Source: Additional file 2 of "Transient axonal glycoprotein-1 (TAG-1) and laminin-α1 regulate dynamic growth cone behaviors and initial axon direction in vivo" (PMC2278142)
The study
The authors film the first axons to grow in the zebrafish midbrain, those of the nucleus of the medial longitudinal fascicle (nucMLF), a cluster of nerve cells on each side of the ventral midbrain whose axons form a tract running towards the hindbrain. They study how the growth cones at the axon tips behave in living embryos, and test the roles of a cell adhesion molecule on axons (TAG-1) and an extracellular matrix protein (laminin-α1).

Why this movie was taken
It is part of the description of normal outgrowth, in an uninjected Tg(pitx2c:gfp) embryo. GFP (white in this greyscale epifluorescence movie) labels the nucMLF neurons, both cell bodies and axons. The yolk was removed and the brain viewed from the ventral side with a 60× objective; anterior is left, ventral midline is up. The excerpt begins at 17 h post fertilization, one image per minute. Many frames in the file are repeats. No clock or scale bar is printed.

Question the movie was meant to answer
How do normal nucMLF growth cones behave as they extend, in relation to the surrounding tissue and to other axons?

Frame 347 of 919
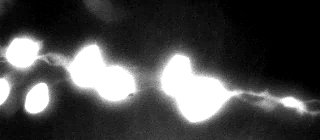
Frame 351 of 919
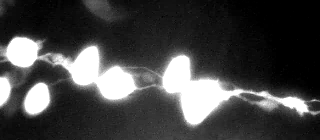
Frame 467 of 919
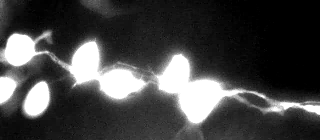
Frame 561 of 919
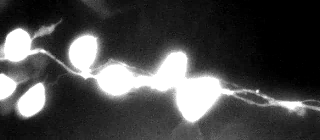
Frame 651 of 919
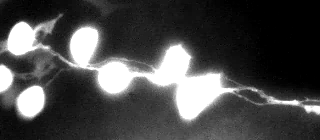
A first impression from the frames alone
A soma-sized body seems to leave the posterior neuron laterally within about half an hour, and a faint cone persists where it went. Seen: at frame 351 the lower posterior soma tapers to a lateral point. By 393 it is a long column with a saturated, soma-sized bulb, and at 419 the column runs off the field. By 445 the neuron has rounded back up, with a faint cone widening away from it that stays through about 629 and is gone by 651. No other cell in the movie does this, and the notes left it open. Inference: a GFP neuron translocating its soma out of the nucleus, a late division with one daughter leaving, or a very large transient process. A departing cell would mean that some cells leave this nucleus while its tract is forming. The persistent cone could be a trailing process or an out-of-focus cell just outside the field.

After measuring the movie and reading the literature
Neuron bulges sideways, then retracts; departure not supported
In one of one normal embryo movies showing it (0 of 5 other movies sampled), the rearmost midbrain neuron put out a wide rounded lobe for about 20-25 minutes, after which the bright part withdrew towards the cell and a faint outline stayed; no departing cell was seen, though this cannot be strictly ruled out.

What cannot be settled comes first: the cell is clipped at 255 in a single plane with no nuclear label, so whether a nucleus entered the lobe, and what drove it, are untested. This is one event in one cell; it was not seen in sampled frames of five other movies, one of them normal.

The caudal-most neuron of the nucMLF leads the tract into the hindbrain. In this normal embryo its cell body pushes out a wide lateral lobe. The first reader thought a soma-sized body left the nucleus. The shape change is real; the departure is not supported.

The file holds 306 unique images, one per minute. Focus steps at frame 351, but the lobe begins afterwards, with shifts of 0.3 px or less. Its saturated edge moves from row 122 at frame 363 to 137 at 395, stays near there to 419 apart from a one-minute drop to 129 at 399, and is back at 122 by 437. By the Fig 2b scale bar the lobe is 8-9 µm wide and advances about 0.5 µm/min.

Three results argue against a cell leaving. Brightness recedes towards the soma after 419 and declines to the image edge. The medial part of the posterior cells does not shrink: 1971-1981 saturated pixels before, 1966-2104 after. Strongest, Fig 2b shows this movie with more tissue below: at 0:00 the lobe ends in a rounded, dimmer cap still joined to the asterisked soma; at 1:02 there is no bright cell, only a faint round outline; by 1:58 it has gone. No panel covers the hour between 0:00 and 1:02, so a fast exit is improbable rather than excluded.

I infer a large bleb or short thick process that mostly emptied back. Germ-cell blebs fill by cytoplasmic inflow, and newborn spinal neurons retract transient protrusions, though longer, thinner and earlier. Against this, the dip at 399 would suit an overlapping cell moving in depth, and the residue has bright edges at 453-512 (95 and 88 against 80 at first), which would suit a thin cup round an unlabelled neighbour; but it is filled at 435-447 and has no consistent rim at 540-600. Photodamage is possible: yolk-free embryo, one exposure each minute.

The paper pictures the lobe but does not comment on it in the passages I read. The value here is mostly corrective: this movie gives no evidence that cells leave the nucleus.

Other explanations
1. Soma leaves the nucleus (~6%). FOR: soma-sized saturated bulb reaching the crop edge; not strictly excluded between 0:00 and 1:02, beyond the wider field, or in depth from a stacked pair. AGAINST: tip still attached at 0:00, no bright body at 1:02 or 1:58, brightness recedes proximally, medial area not reduced.
2. Late division with one daughter leaving (~3%). FOR: bulb size only. AGAINST: as above; no furrow or second bright cell seen; soma and axon persist.
3. Overlapping cell shifting in plane or depth and returning (~12%). FOR: saturated single plane, overlapping somata, one-minute dip at 399. AGAINST: one smooth outline; no focus step during the bulge.
4. Thin cup around a rounded unlabelled neighbour or debris (~7%). FOR: round outline at 1:02, edges brighter than centre at 453-512. AGAINST: solidly filled at 0:00; centre brighter at 435-447; no consistent rim at 540-600; no body seen independently.
5. Pure focus or display artefact (~2%). AGAINST: blur ring and neighbouring cells stay stable through the bulge.
6. Injury or phototoxic bleb: a possible cause within the best reading, untested. Yolk removed, one exposure of 300-600 ms each minute; the neuron stays bright to the end.

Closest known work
Nearest: PMC6584357 (opened in passages): differentiating zebrafish spinal neurons extend and retract transient basal protrusions. Same: transient protrusion of a young neuron. Differs: two long thin processes (maximal extension 86.8 µm), 6.8 h, before the axon; here one broad ~10 µm lobe, ~25 min, in a cell that appears to have its axon already.
PMC6391022 (opened in passages): blebs of zebrafish germ cells fill by cytoplasmic inflow without volume change. Same: rounded lobe filled from the body. Differs: germ cells, followed over about a minute.
PMC10329692 (abstract only): stressed SH-SY5Y cells recover from profound blebbing; cultured line, ethanol.
PMC2278142 (source, opened): pictures the lobe without comment in the passages read.
Left as new: only the size, timing and cell type of a single event.

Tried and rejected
Halo brightness as a proxy for lost GFP: it rises with background, so it can neither show nor exclude loss of a stacked cell. Nucleus or structure in the bulb: impossible, clipped at 255. Measuring the figure by script: files not reachable, so figure distances and the frame match are by eye. S3 lower-left dim body as a second case: rejected, a separate cell at the rotated frame edge. A constantly hollow remnant: not upheld, filled at 435-447 and no consistent rim at 540-600. Searches on nucMLF soma movement, lateral processes, neuronal blebs and engulfment: no match.

